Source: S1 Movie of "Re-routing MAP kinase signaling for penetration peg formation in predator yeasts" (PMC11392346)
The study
The authors examine predation by the yeast Saccharomycopsis schoenii, already known to attack other fungi when starved, for example of methionine. They use live fluorescence microscopy, gene deletions and transcriptomics to study how it interacts with Saccharomyces cerevisiae prey.

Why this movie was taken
It is part of the basic description of the predator-prey interaction. Predator (elongated cells) and prey (ovoid cells) were mixed on minimal medium agar slides containing calcofluor white (CW). The predator is the wild type carrying a histone H4-GFP tag. Both species carry H4-GFP, which marks nuclei and is used to monitor cell viability. CW binds chitin in cell walls, bud scars and septa. Images are greyscale; left panel: brightfield (DIC) plus GFP; right panel: CW plus GFP, so both signals appear white there. The printed clock is in minutes, 0' to 276', about 4 min per frame (70 frames). Scale bar 5 µm (from the matching figure).

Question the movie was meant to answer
When predator and prey cells are in contact, what happens over time to the shape, growth, nuclei and CW signal of each?

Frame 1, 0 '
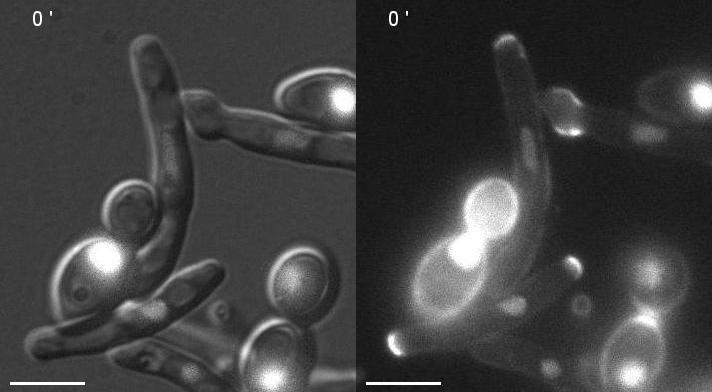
Two yeasts share a nutrient-poor surface: the elongated predator *Saccharomycopsis schoenii* and its ovoid prey, *S. cerevisiae*. Earlier work shows that *S. schoenii* has lost the sulfate assimilation genes and needs organic sulfur such as methionine, although general nutrient limitation, not methionine lack alone, triggered its killing in nutrition tests (PMC6508603). It attacks by pushing a narrow penetration peg into the prey, killing the cell and probably feeding on its contents. The movie tests how contact changes growth, nuclei and wall chitin on both sides. H4-GFP reports whether chromatin stays packed in a nucleus, and calcofluor white reports exposed chitin.

At the start, predators already lie against a budded prey cell, but no peg or prey collapse is visible. This prey mother is plump and holds a compact, very bright nucleus beside the bud neck, while its bud shows no distinct nucleus, consistent with a cell nearing mitosis. Calcofluor labels both walls, the bud's most strongly. A second prey pair is joined by a chitin-rich neck or septum; its upper cell has a hazier nuclear signal, perhaps only because it is out of focus.

Predator nuclei are dimmer but discrete. Chitin is concentrated in caps at predator cell ends, probably scars or septa from earlier divisions, while the side walls stain weakly. Both species therefore look largely intact, giving a pre-attack baseline.

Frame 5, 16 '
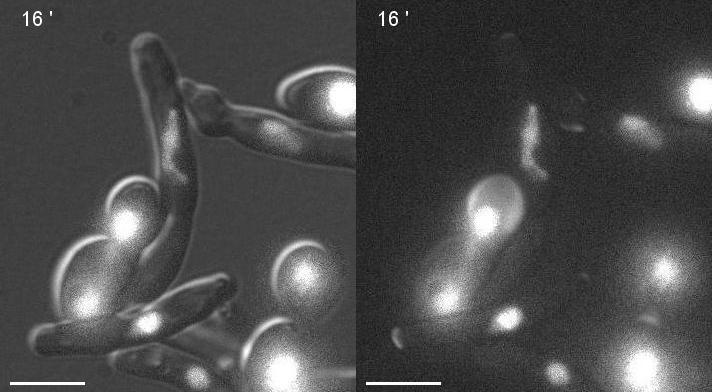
The touched prey cell is still alive and carries its cell cycle through nuclear division. Its H4-GFP nucleus stays compact near the bud neck until 8', stretches into a rod along the mother-bud axis by 12', and by 16' forms two masses, one just inside the bud and one at the far end of the mother. This supports the earlier reading of a cell nearing mitosis. In budding yeast, an elongating anaphase spindle does this inside an intact nuclear envelope, with dynein helping to pull it through the neck. Wall contact alone has therefore neither stopped the spindle nor visibly collapsed the prey.

The curved predator beside the bud keeps its outline, but its nucleus changes shape repeatedly and is drawn into a thin, kinked strand by 16'. Cytoskeletal pulling or squeezing past vacuoles could explain this; early mitosis is possible, but no separated daughter nuclei are visible.

Calcofluor fades on both species at 16' as focus shifts, so this is not evidence of chitin loss.

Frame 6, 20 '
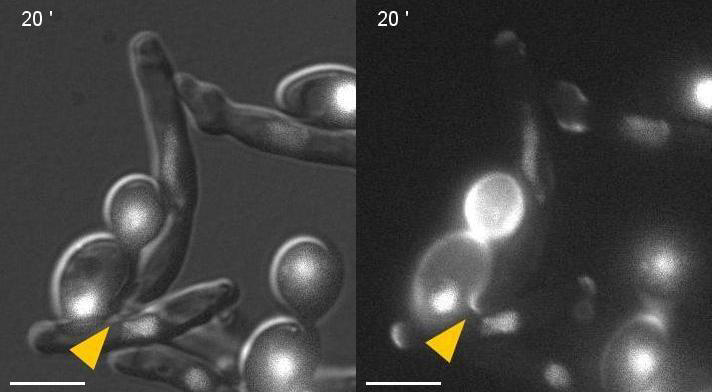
The predator is probably building an attack site: a short, curved calcofluor-positive structure now sits where the prey mother's flank meets the predators, at the spot the authors mark with an arrowhead. In the wall-focused views from 0' to 12', the mother's outline here was smooth and carried no such structure, so an old prey scar is unlikely. The new chitin signal could be predator wall being laid down for a penetration peg, or prey wall reinforced under attack; penetration itself is not yet shown. Several predator cells converge there, leaving the attacker's identity uncertain.

The prey mother remains plump, its nucleus compact at the pole away from the bud, so it has not visibly been killed. The hazy bridge between its two chromatin masses has gone, consistent with completed nuclear separation. Chitin is strong at the neck, where the ring and later septum form. The bud's nucleus looks more diffuse, probably because of focus and overlying wall signal.

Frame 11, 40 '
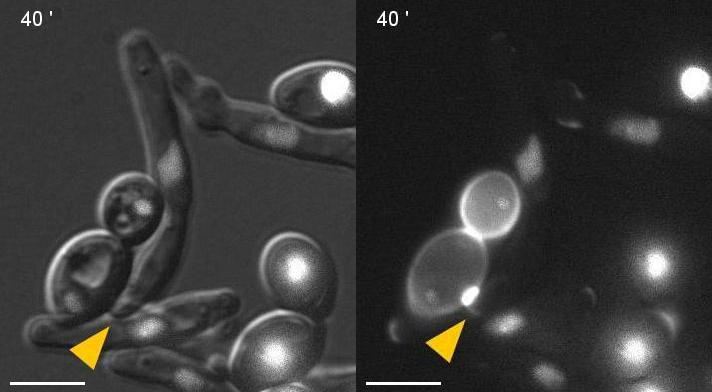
The predator has now very probably breached the prey mother, and both mother and bud are dying. The faint chitin crescent at the contact site becomes an intense, persistent plug just inside the prey outline by 24'. It has no matching H4-GFP signal, so it is wall material, fitting a penetration peg. The curved predator's tapered end meets this spot, making it the likeliest attacker.

Both prey nuclei are compact and bright until 28'. The mother's then dims sharply by 32', while the bud's shrinks but stays intense until 36' and is faint by 40', a lag of only about 4-8 minutes. Neighbouring prey nuclei stay bright, arguing against bleaching; histone degradation or nuclear breakdown is likelier. The lag suggests damage spreading through a still-open neck, although a separate attack on the bud is possible. Meanwhile the prey cytoplasm turns granular around a prominent vacuole, but neither cell has collapsed.

The curved predator's nucleus rounds up undivided, weakening the mitosis idea. A second predator, not touching this prey, lengthens a small new tip from its swollen end, so growth is not confined to the attacker.

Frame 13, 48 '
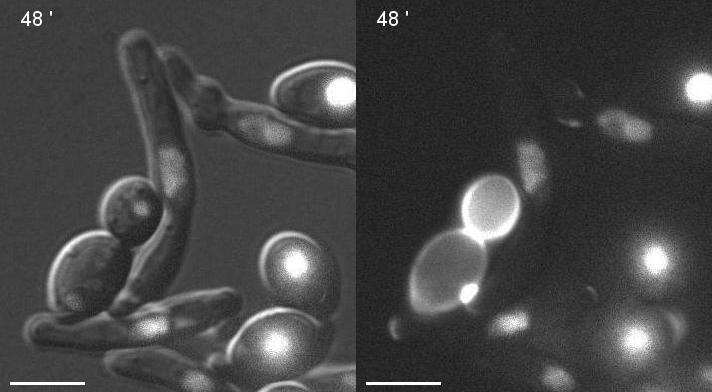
The attacked prey pair is losing its internal organisation, as expected once the membranes that separate cell compartments fail. The mother's prominent vacuole disappears between 40' and 44', leaving a finely textured interior, and the bud's vacuole-like structures become indistinct by 48'. Vacuolar rupture would release acid and proteases that could help digest the prey from within, although collapse without leakage, or a small focus change, is also possible.

The mother's H4-GFP remains a faint patch at its far pole. The bud's nucleus is still visible beside the DIC image but sinks into a brightening interior haze in the calcofluor panel. That haze probably reflects dye entering through a leaky membrane, perhaps with some dispersed H4-GFP; part of the rise is brighter display.

The chitin-rich plug stays put with a faint tail toward the predator's tip, fitting a stable peg. The prey walls still hold their shape, so killing precedes any major collapse. Predator nuclei change shape but do not clearly divide, and neighbouring prey nuclei remain bright.

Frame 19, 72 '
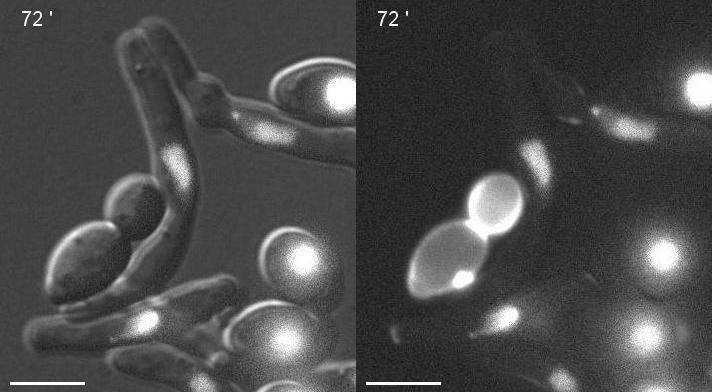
The predator has finished killing the prey pair and is probably starting to draw on its contents. The bud's H4-GFP nucleus fades over 52-56' and is no longer distinguishable by 60', and the mother's last chromatin patch is also lost, while prey nuclei in untouched neighbours persist. The mother has become modestly slimmer, suggesting lost turgor and fluid loss or uptake by the predator, although the pair also tilts. Its wall has not caved in, and the chitin-rich plug remains at the contact.

The curved predator's lower end now reaches farther along the mother's underside, through tip growth or sliding. Another predator clearly extends its tip alongside the first, so growth is under way, but its link to this meal is unproven.

The curved predator's nucleus draws out a long tail by 60-64', then retracts by 68' without dividing, fitting transient cytoskeletal pulling. Brighter nuclei at 72' occur in both species, so they need not mean chromatin condensation.

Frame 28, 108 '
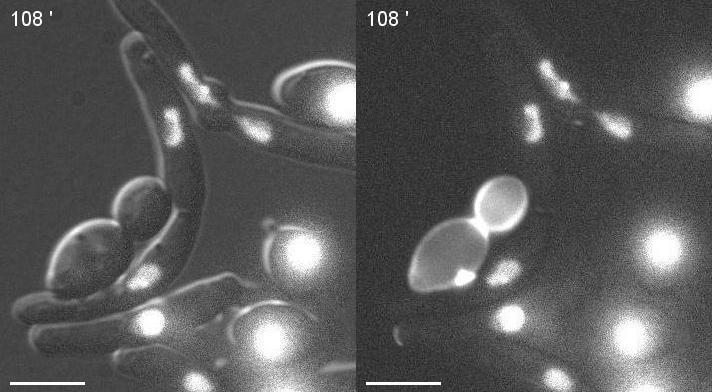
The curved predator has completed a nuclear division while attached to its dead prey. Its single nucleus at 88' has become two H4-GFP masses by 96', which then move apart, one into the upper cell body and one into the growing arm beside the chitin plug. By 108' a thin cross-line between them, with at most faint calcofluor signal, is probably a new septum. Unlike the earlier stretch-and-recoil episodes, this is mitosis.

The arm's tip now projects about 3 µm farther beyond the prey while the cell's other end stays put, so it lengthens by tip growth rather than sliding. The second predator also elongates, and between 104' and 108' its nucleus splits across the narrow neck, sending one mass toward the new extension. Prey-derived sulfur may fuel the first cell, but the second has no visible penetration here, so division alone does not prove feeding.

Living prey grow too: the upper cell of the second prey pair becomes pointed at 96-100' and carries a small round bud by 108', so it has entered a new cell cycle amid predators. The first prey remnant and plug barely change.

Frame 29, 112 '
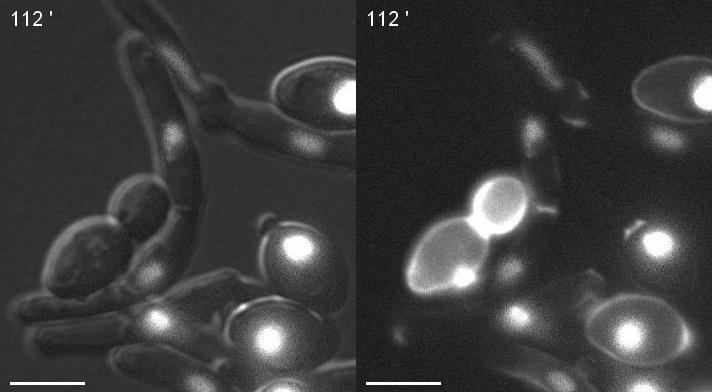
The curved predator is sealing itself into two compartments after mitosis. The thin cross-line seen at 108' is now a distinct calcofluor-positive bar between its separated H4-GFP nuclei, which supports the septum reading. Fungal septa typically form as chitin is laid down inward behind a contracting actomyosin ring. The bar's sudden clarity partly reflects focus returning to the walls, since untouched prey outlines sharpen too, so it need not all be new chitin. The nucleus nearer the plug now lies in its own compartment, on the side contacting the dead mother.

The second predator's nuclei separate further, the leading one moving into the extension while the other retreats from the neck. Spindle elongation or motor-driven nuclear transport could do this. Short chitin marks flank the neck, but a completed septum is not resolved there, and these may be older scars.

The upper cell of the second prey pair enlarges its new bud and shows a chitin bar at the bud's base, as budding yeast does when it lays a chitin ring there. Its nucleus and its partner's stay bright, so both are alive despite nearby predators. The first dead pair keeps its shape.

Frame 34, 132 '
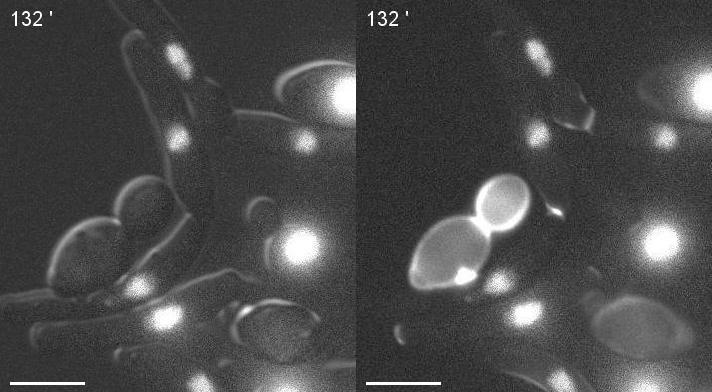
A second prey cell, the lower partner of the second pair, now dies, and quickly. Its H4-GFP nucleus is compact and bright at 116', hazy and much dimmer at 120', a faint spot at 124' and gone by 128'. Its upper partner keeps a bright nucleus and an enlarging bud, so neither bleaching nor focus explains the loss, and the damage did not cross between the partners, presumably because their septum had closed. The victim's interior calcofluor haze rises as its nucleus fades, as in the first victim, fitting a leaky membrane plus some dispersed histone.

Predation is the likely cause. Small rounded ends, probably of predators, press on one shoulder of the victim, and a refractile thickening appears there by 112-116', just before nuclear loss. It has no bright calcofluor plug like the first attack, so the entry point and attacker remain unproven.

The curved predator bends abruptly at its new septum between 116' and 120', and the chitin bar tilts and condenses. The daughters are probably starting to separate as the outer wall gives way under turgor. The second predator's neck gains a stronger, angular chitin edge, suggesting similar septation. The curved predator's arm also keeps growing past the first prey, whose remnant and plug hold steady.

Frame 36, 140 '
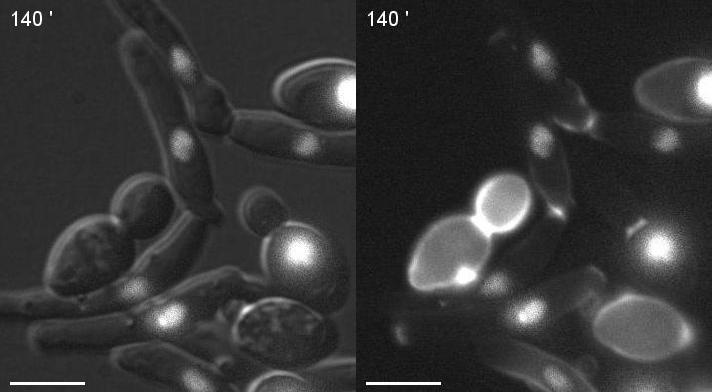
The second victim now looks like the first: a dead cell with disorganised contents inside a wall that still holds its shape. As focus returns to the cell bodies at 140', its interior is coarse and mottled, with no H4-GFP nucleus, and its calcofluor haze is well above that of the living prey at the upper right. This contrast supports dye entry through a failed membrane, though the sharper walls and chitin patch at one pole are largely a focus effect. The refractile thickening on its shoulder persists where the small rounded ends touch it, and another predator's blunt tip lies close by, but no peg is resolved.

Its upper partner keeps its bright nucleus and a bud now about 3 µm wide, with a chitin bar at the bud neck, so that cell is still growing and death remains local.

The curved predator's daughters stay joined but kinked at their septum. A short bump now projects from the upper daughter beside the septum, on the side facing the budded prey, and probably marks a new site of polarised growth. The arm's nucleus stretches at 136' and rounds up by 140' without dividing, resembling the earlier transient pulling. The first kill and its plug do not visibly change.

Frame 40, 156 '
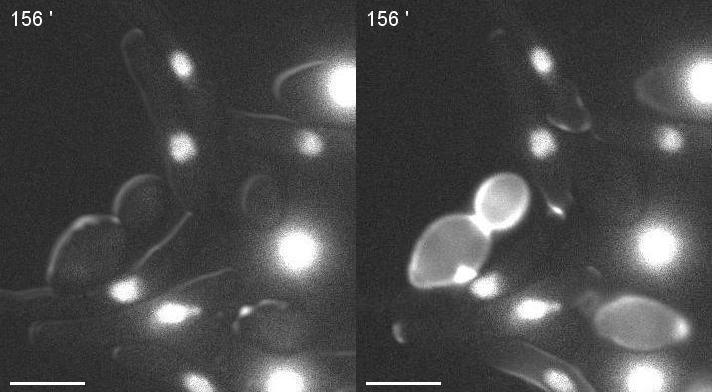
The curved predator's upper daughter is growing a branch toward the budded prey. The bump beside its septum reaches about 3 µm by 148' and keeps the same heading, so this is directed tip growth, although contact with the prey is not yet resolved. That prey still has a compact nucleus and an enlarging bud.

The second victim is probably losing turgor and fluid after its membrane failed. Its short axis narrows by roughly a tenth, mostly by 148', while the wall stays smooth and uncollapsed. This fits leakage or predator feeding, though a slight tilt could contribute. The chitin patch at its far pole sharpens, but it was already present before this cell died, so it is probably an old scar rather than an attack site.

The predator extending toward this victim draws its nucleus into a long tail pointing away from the prey at 148'. The nucleus rounds up by 152', then forms a short beak toward the prey by 156'. The reversal without daughter nuclei favours transient cytoskeletal pulling over mitosis.

Another prey nucleus comes into view at the lower edge, so survivors remain. Nuclei of both species look brighter at 156' because of display scaling, not chromatin condensation. The curved predator's septum is unchanged.

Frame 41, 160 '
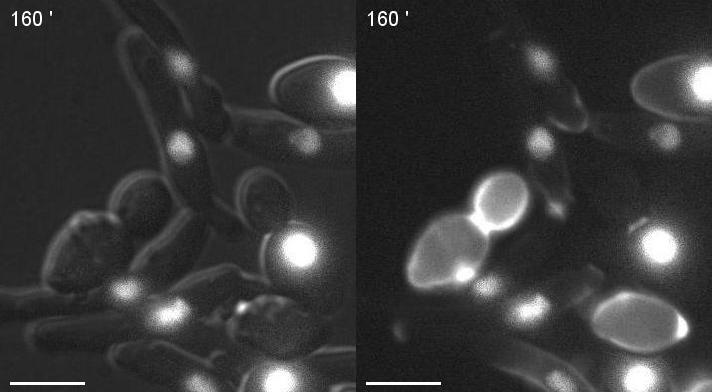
The upper daughter's new branch has reached the prey's bud. With focus back on the cell bodies at 160', its tip, now about 3.5 µm from the septum, lies against the bud's underside. Because it has lengthened steadily from the septum, it arrived by growth. No attack is visible: the budded prey keeps one compact, bright mother nucleus and none visible in its bud, with chitin at the neck, so it has not visibly entered anaphase.

On the first dead mother, a slight bump now rises from the wall on the side away from the plug, and a faint calcofluor line crosses the interior beneath it. This may be predator growth inside the carcass beginning to push out, but the change is small and coincides with the return of focus.

The predator beside the second victim has largely pulled in the beak its nucleus pointed toward the prey at 156', again without forming daughter nuclei, which strengthens the reading of short-lived cytoskeletal pulling. The second victim stays coarse inside, without an H4-GFP nucleus, yet its wall remains smooth, so its contents are disorganised but its wall has not collapsed.

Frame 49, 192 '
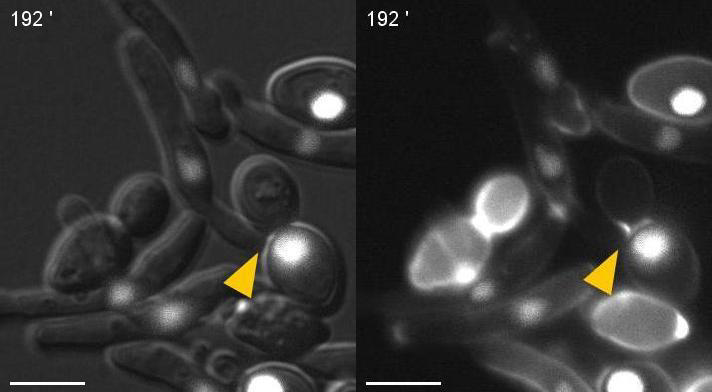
The predators are probably opening a third attack. The branch from the curved predator's upper daughter is about 5 µm long by 172' and has grown along the bud's underside to the neck of the budded prey, where the authors place the second arrowhead. A bright calcofluor wedge sits there at 192', separate from the fainter neck bar and resembling the early mark of the first attack. It probably reflects new wall at a forming peg or reinforcement by the prey, although focus has shifted and penetration is not shown. The prey's H4-GFP nucleus remains compact in the mother, and its bud has widened to about 4 µm, so this cell is still alive and growing.

On the first dead mother, the bump is a distinct rounded knob by 164-168' and enlarges to about 2 µm. Calcofluor lines cross the cell's interior, one running from the plug to the knob's base, which favours a predator filament that has grown through the carcass and is emerging. Growth underneath is not excluded, and the knob has little calofluor signal and no visible nucleus.

The second predator also starts a branch beside its neck septum at about 176', round and about 2 µm across by 188'. Branching next to septa thus occurs in both predators.

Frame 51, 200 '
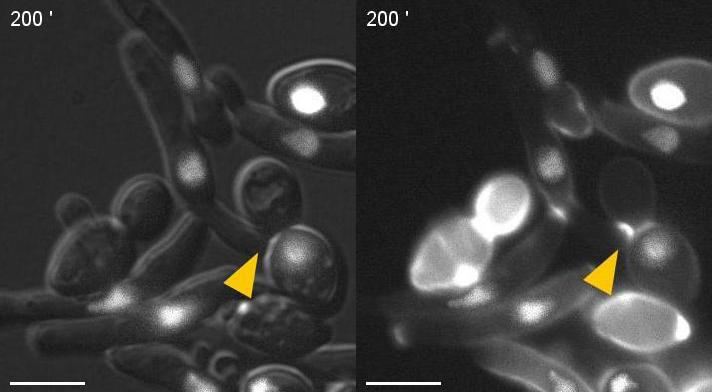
The third attack has very probably breached its prey, and the mother cell is starting to die. Its H4-GFP nucleus is still bright at 196' but becomes a dim, diffuse patch by 200', while predator nuclei brighten and the upper-right prey stays intense, arguing against bleaching or display scaling. The prey's smooth interior turns granular at the same time, pointing to internal breakdown rather than a focus shift alone. Histone degradation or nuclear breakdown could both cause the loss.

The calcofluor wedge persists and strengthens where the predator's branch meets the neck. Collapse within about 8 minutes of its clear appearance resembles the first kill, supporting the penetration-site reading, although no peg is resolved. The mother shows no marked calcofluor haze yet, and its wall remains rounded.

A fourth prey cell, at the lower edge, begins to fail independently: its nucleus is large and round at 192', but by 196' has shrunk to an irregular clump, which dims further by 200'. Its attacker is not visible.

The predator nucleus beside the first plug stretches without clearly dividing. The first carcass's knob shows no further obvious growth.

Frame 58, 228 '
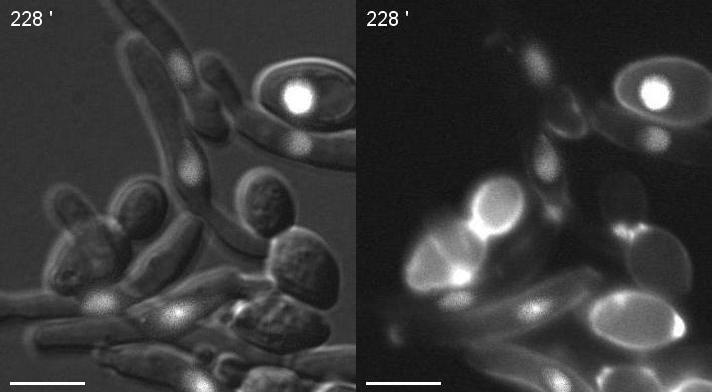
The third prey pair has completed its collapse, strengthening the penetration reading. The mother's H4-GFP is only a faint trace at 204' and gone by 208', while the upper-right prey nucleus stays bright. The bud, which never showed a nucleus, keeps a vacuole-like structure until 208' and turns granular by 212', so damage probably spread through the open neck. Both cells then slim by roughly 10%, fitting turgor loss or feeding. The calcofluor wedge becomes a lumpy band across the neck, probably attack-site wall merging with bud-neck chitin.

Neither cell develops the strong calcofluor haze of earlier victims, so that haze is not a dependable mark of death; its extent may reflect how permeable each membrane becomes.

The lower-edge prey also finishes dying. Its nuclear remnant is faint at 204' and gone by 208', the interior turns coarse, and the cell flattens between 212' and 216' as two wall patches of calcofluor sharpen. It is probably a fourth predation victim, though its attacker is unseen.

The first carcass's knob has lengthened into a finger about 3 µm long. Its base meets the upper end of the calcofluor line running from the plug, favouring a predator filament emerging through the carcass over extruded contents. The second predator's branch also lengthens.

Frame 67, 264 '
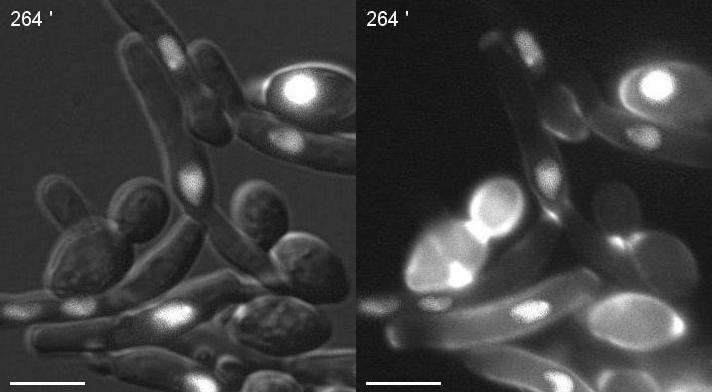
The predator compartment in contact with the first kill now completes another nuclear division. Its H4-GFP nucleus beside the chitin plug is single and elongated at 240', spans a thin bridge to a small leading mass at 244', and is two masses by 248'. By 264' they lie about 4 µm apart, and both have moved farther along the arm, away from the plug. Spindle elongation followed by motor-driven nuclear transport could explain this, unlike the earlier stretch-and-recoil episodes. No new septum is resolved between them. A second mitosis while prey die fits growth on prey nutrients, but does not prove feeding.

The finger on the first carcass lengthens only slightly, by roughly half a micron, and still shows no nucleus. The branch attacking the third prey looks broader and reaches along the mother's flank, while the dead pair tilts; growth may be pushing it. The second predator's branch beside its neck keeps extending.

The upper-right prey keeps its bright nucleus. From about 252' the wall at its free pole thickens in calcofluor and a blurred outgrowth develops there, possibly a new bud, although a predator tip out of focus cannot be excluded. This survivor therefore appears alive.

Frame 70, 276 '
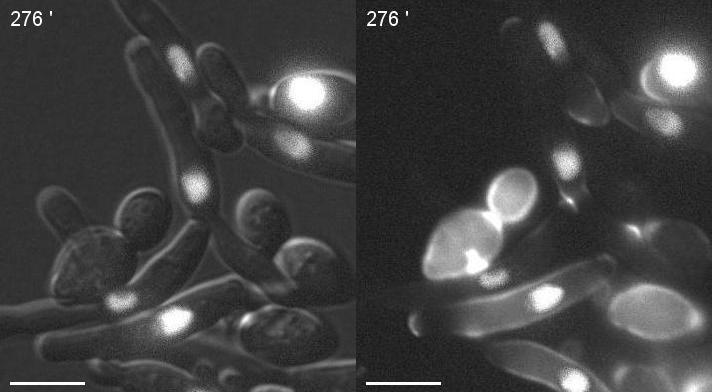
The predator compartment feeding, or at least growing, beside the first kill now spreads its two daughter nuclei along the arm. The leading H4-GFP nucleus reaches the field edge at 268' and is gone by 272', most likely carried out of view toward the growing tip. The whole field shifts slightly the opposite way, so its exit is real movement. Its sister reverses and slides about 2 µm back to the plug. Their opposite movements support true mitosis followed by nuclear positioning, probably by spindle elongation and then cytoskeletal motors, so that each future compartment gets a nucleus. No septum is resolved between them yet.

The finger on the first carcass does not clearly lengthen and still shows no nucleus, so its identity remains unproven. The dead prey keep their walls and show no nuclei, while the neighbouring predator nuclei persist undivided.

The upper-right prey retains a bright nucleus, and by 272' a small rounded body sits against its pole, where the wall stains more strongly. It is probably a new bud, though it is out of focus and a predator tip is possible. Contact with nearby predators has therefore not killed every prey cell by the movie's end.

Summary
*S. schoenii* kills *S. cerevisiae* prey one cell or connected mother-bud pair at a time, apparently through a local breach at the contact site, and keeps growing among the dead. The first prey still divided its nucleus by 16'. A chitin-rich mark, absent at 0-12', appeared at its contact with predators at 20' and became a plug by 24'. The mother's H4-GFP faded sharply by 32' and the bud's by 40', with the last traces gone by about 60'; the interiors turned granular, calcofluor haze rose, and the cells slimmed inside standing walls. A second prey lost its nucleus at 116-128'. Its upper partner budded from about 100', then gained a calcofluor wedge at 192' and lost its own nucleus at 196-208'; its bud became granular by 212'. A fourth lost its nucleus at 192-208'.

Predators extended tips, branched beside septa, and divided nuclei at about 96', 108' and 248', with septation at 108-112'. The branch that met the third prey grew out from 140'. Prey sulfur and nutrients probably support this growth, but no transfer was seen. The upper-right prey still had a bright nucleus at 276' and was probably budding.

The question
The movie answers it partly. Prey fate is clear: attacked cells lose nuclear signal, their cytoplasm becomes granular and they shrink modestly without wall collapse (0' versus 48', 140' and 276'), whereas unattacked prey keep budding. Predators stay nucleated, elongate, branch and divide (96-112', 140-192', 248-276').

Calcofluor is strongest evidence at the first contact, where the plug precedes nuclear loss (20-32') and persists to 276'; the 192' wedge supports the pattern, and the same order, a bright contact mark before the prey nucleus shrinks, appears in the companion S2 movie. Interior haze is less consistent, and focus and display scaling limit comparison of intensities. The second kill shows only a refractile thickening at its contact, and the fourth shows no attacker. The movie does not resolve a peg, show which species makes the plug, or prove feeding, and it has no predator-only control for growth. In the companion movie of the *Ssste12* mutant, which does not kill, predators still lengthen and prey multiply, so growth alone is not evidence of feeding.

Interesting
1. Bud and mother died together in the first and third attacks, the first bud's nucleus lagging its mother's by only 4-8 minutes, but the second victim's upper partner outlived it by about 80 minutes. An open neck may pass damage that a closed septum blocks, although separate attacks are possible. Confidence in the timing is high, in the cause low to moderate. Test: image a prey plasma-membrane marker and cytosolic dye, comparing attacks before and after septum closure.

2. A knob emerged from the first carcass at 160-168' and lengthened to nearly 4 µm by 272', and a calcofluor line ran from the plug to its base. The predator may grow through its prey, but no nucleus entered the finger, and a predator growing underneath is possible. Confidence is moderate. Test: three-dimensional imaging with a predator membrane marker, or electron microscopy.

3. The first two victims developed strong calcofluor haze, but the third did not. Attacks may differ in how far they permeabilise the membrane or wall; focus may contribute. Confidence is low to moderate. Test: propidium iodide with calcofluor at fixed exposure, across many kills and in chitin-synthase mutants.

